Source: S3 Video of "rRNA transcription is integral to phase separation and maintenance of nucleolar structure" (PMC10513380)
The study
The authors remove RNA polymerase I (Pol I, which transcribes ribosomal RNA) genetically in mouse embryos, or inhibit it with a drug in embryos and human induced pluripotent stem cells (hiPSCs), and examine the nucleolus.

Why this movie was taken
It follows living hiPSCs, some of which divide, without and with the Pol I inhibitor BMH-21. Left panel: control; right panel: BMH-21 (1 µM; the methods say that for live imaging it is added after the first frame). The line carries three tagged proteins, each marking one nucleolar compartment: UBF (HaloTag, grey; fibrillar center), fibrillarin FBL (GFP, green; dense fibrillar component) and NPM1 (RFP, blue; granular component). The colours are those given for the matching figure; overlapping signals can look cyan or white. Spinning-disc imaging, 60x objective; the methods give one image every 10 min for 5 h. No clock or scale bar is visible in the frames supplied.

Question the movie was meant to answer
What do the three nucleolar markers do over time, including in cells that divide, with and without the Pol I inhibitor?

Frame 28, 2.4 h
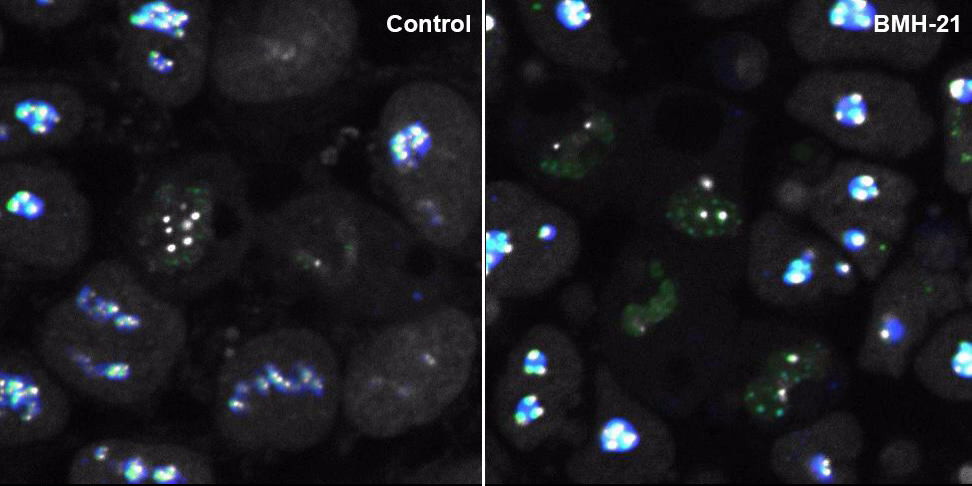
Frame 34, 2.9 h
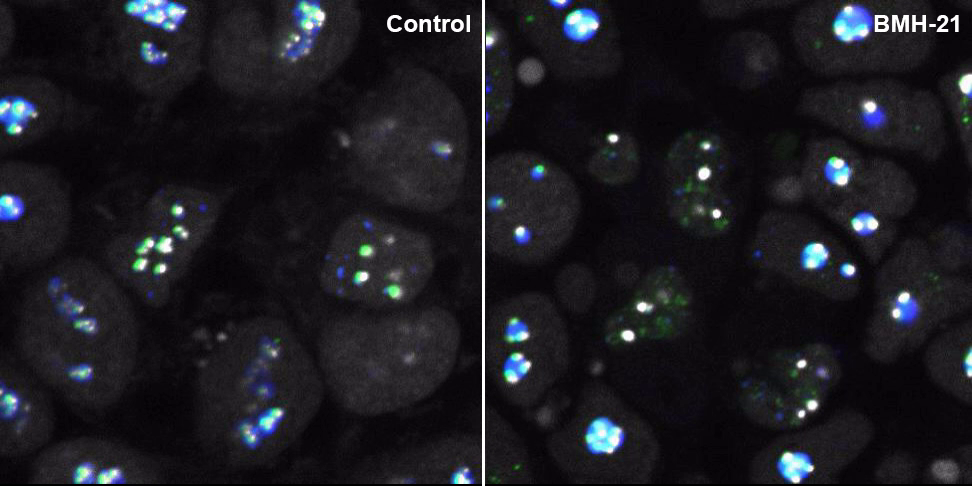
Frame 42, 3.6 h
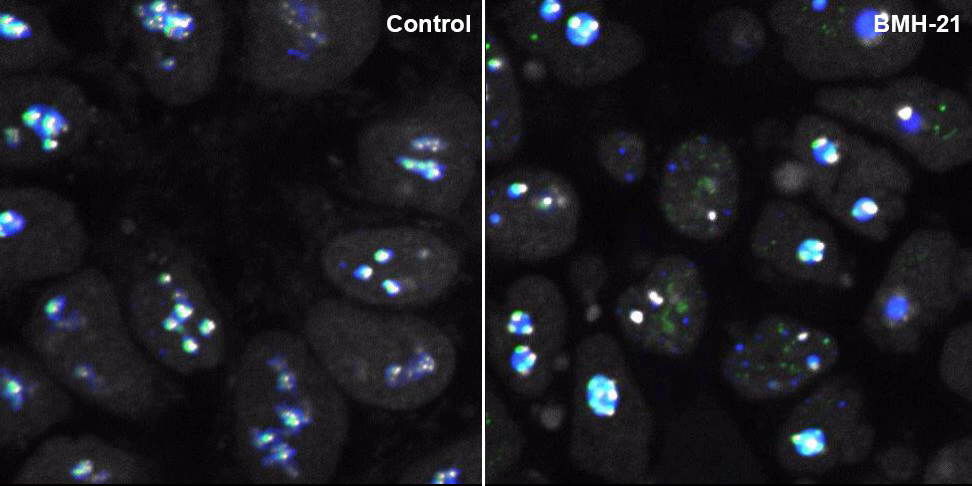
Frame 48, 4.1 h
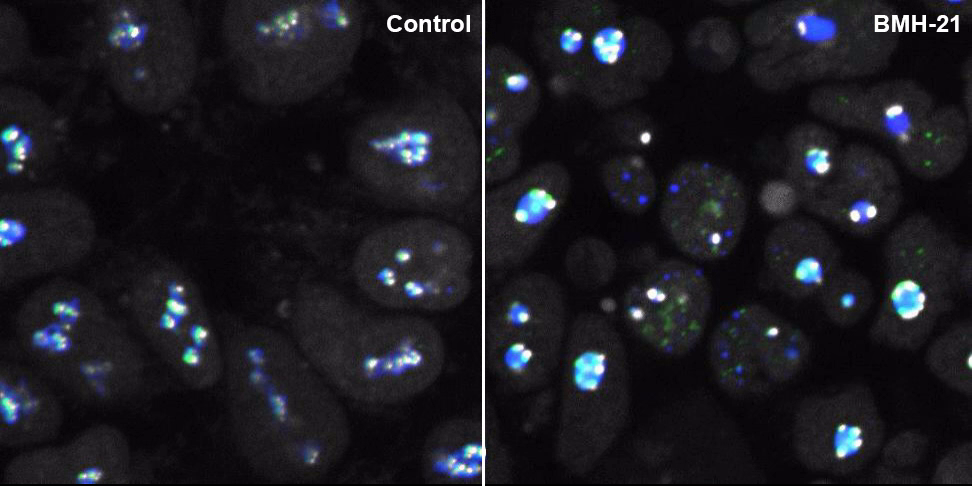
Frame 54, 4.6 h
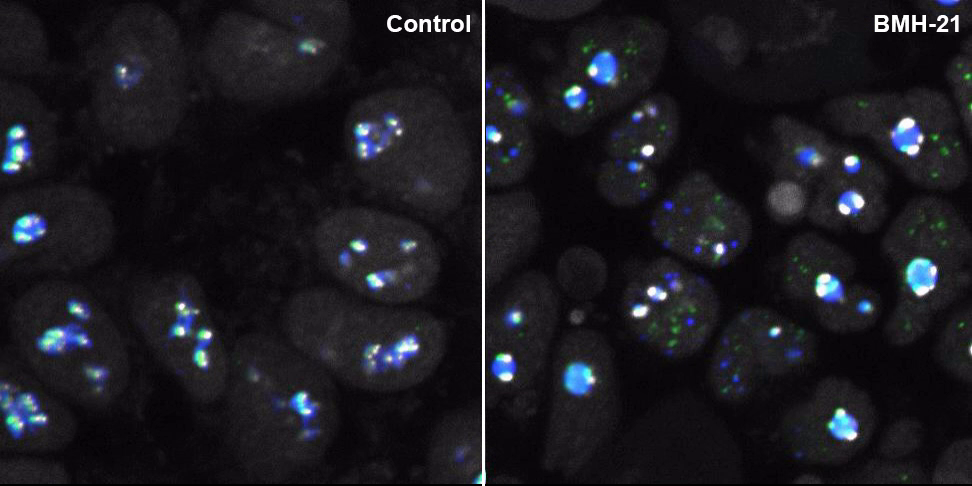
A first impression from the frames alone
NPM1 reaches silent rDNA without the FBL layer that precedes it in controls. Seen: in control daughters FBL gathers around UBF within about 10 min and NPM1 follows 30-40 min later. In drug daughters UBF stays FBL-poor, yet NPM1 specks grow and border every in-focus UBF spot by 5.0 h. Inference: NPM1 may have a route to rDNA or UBF chromatin that needs neither nascent pre-rRNA nor FBL, so the usual inside-out order may be a kinetic preference rather than a strict dependency.

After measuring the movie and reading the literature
Nucleolar pieces partly regroup after division despite inhibitor
In daughter cells born under an RNA polymerase I inhibitor, the outer nucleolar protein NPM1 slowly gathered against the UBF spots that mark ribosomal genes (all 9 spots measured in 3 daughters in the last frames); fibrillarin was weak there but not absent, and NPM1 clearly came first in only 2 of 4 daughters.

The nucleolus comes apart at mitosis and rebuilds around ribosomal genes, marked here by UBF. The first reader saw FBL precede NPM1 in controls, but NPM1 reach 'silent' rDNA without FBL under BMH-21. The mechanism cannot be tested here: no RNA or Pol I activity was measured, and UBF cores are saturated. 'Without FBL' came out against the claim.

Every second frame is a duplicate. Matching stills to Fig 4, and the S1 clock, give 5 minutes per unique image, although Methods say 10. The movie covers about 145 minutes.

Mitotic UBF alone is grey, isolated NPM1 foci carry no green, and simulated chroma compression creates none. Rim colour therefore reports FBL and NPM1.

In 2 of 2 control daughters FBL surrounds UBF at 75 minutes and NPM1 follows about 15 minutes later. In drug daughters NPM1 stays near background until about 100 minutes, then rises from 14 to 116 (null 19) at 145, present on 9 of 9 measured spots in 3 daughters. That part is sound, though six of the nine spots are in one daughter.

FBL is weak, not missing: 8 of 9 final spots carry 40-48 against a null near 8, and S1's one dispersed-marker nucleus has bright FBL beside UBF and NPM1. The order is mixed. In B and C, strong NPM1 coexists with background-level FBL at 120-130 minutes. In A and D both are present when NPM1 is first strong, and weak early FBL appears in B, C and D. Pooled FBL reaches p<0.05 at 80 minutes, NPM1 at 90. Thus NPM1-first is visible in 2 of 4 daughters from 2 mothers, and a thin early FBL layer is not excluded.

The likeliest account is slow, partial regrouping into small stress-type bodies. Daughter C ends with round NPM1 bodies bearing UBF at their edges, like capped interphase nucleoli. Inherited pre-rRNA could supply the link; a review says NPM1's nucleolar-chromatin binding depends on UBF and on its own RNA binding.

The paper describes dispersed puncta and failed reassembly. Its drug stills end at 95 minutes, before the NPM1 rise, so later frames qualify 'unable to reassemble' without overturning it: most NPM1 foci remain away from UBF. The authors' reply on embryo remnants anticipates RNA-independent contacts. What is left as new is small: late NPM1 apposition with weak FBL. Searches found no report, but missed the classic prenucleolar-body papers. Fig 3's image was not opened, only its legend.

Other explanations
1) Inherited or residual pre-rRNA carries NPM1 to UBF (not exclusive; 45%). For: established persistence of partially processed pre-rRNA through mitosis (title of Dundr & Olson 1998 in the reference list; 'remaining pre-rRNA' in the source paper). Against: not measured here.
2) Direct NPM1-UBF/rDNA chromatin affinity, the reader's route (25%). For: a review says NPM1's chromatin binding depends on UBF. Against: it says RNA binding is also needed; most NPM1 foci lie away from UBF (14 isolated, 7 near, f59).
3) A thin FBL layer is there first, weak or hidden by saturation, so the normal order is kept at lower amplitude (45%). For: early FBL rims of 49-58 in B, C, D, pooled FBL p below 0.05 at 80-85 min before NPM1, clipped cores. Against: FBL is at null in several B and C spots at 115-130 min while NPM1 rises.
4) Chance overlap as NPM1 foci multiply (10%). For: single-spot p up to 0.23. Against: 9/9 spots, 116 vs null 19, pooled p 1e-5 (non-independent).
5) Colour bleed or chroma compression (<5%): three controls against.

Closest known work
Nearest opened: PMC10513380 (source): same cells and movie; reports failed reassembly. Left as new: only the late NPM1 apposition at UBF with weak FBL after 95 min. PMC2989734 (review, opened): NPM1 binding to nucleolar chromatin needs RNA binding and, indirectly, UBF (citing Hisaoka 2010); same link, no mitotic exit. PMC5708645 (opened, passages): actinomycin D gathers FCs/DFC into caps on a round remnant, live fibrillarin-GFP and UBF-GFP; same end geometry, from an interphase nucleolus. PMC9385865 (opened): CX-5461 compaction; no mitotic or B23 hit in the body text. PMC3902904 (opened): B23 RNA binding; Hisaoka 2010 only as a reference. PMC2627835 (opened): B23 and fibrillarin in RBM19 mutant embryos; distant. PMC7140423 (opened, no match). PMC2423177: attempted, not available. Ten searches found no report of this in Pol I-inhibited daughters, but classic prenucleolar-body papers did not come up, so absence is weak evidence.

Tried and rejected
10 min/5 h clock: replaced by 5 min/145 min after matching Fig 4 stills and the S1 clock. Colour bleed or chroma subsampling: rejected. Complete FBL absence: rejected. A general NPM1-first order, kept in my first draft from pooled medians: withdrawn, because the per-daughter values support it in 2 of 4 and pooled FBL p values drop first. Chance overlap: disfavoured, not excluded. Absolute control-versus-drug intensities: not relied on, panel scaling unknown. Daughter A after f53: dropped, mask merged.

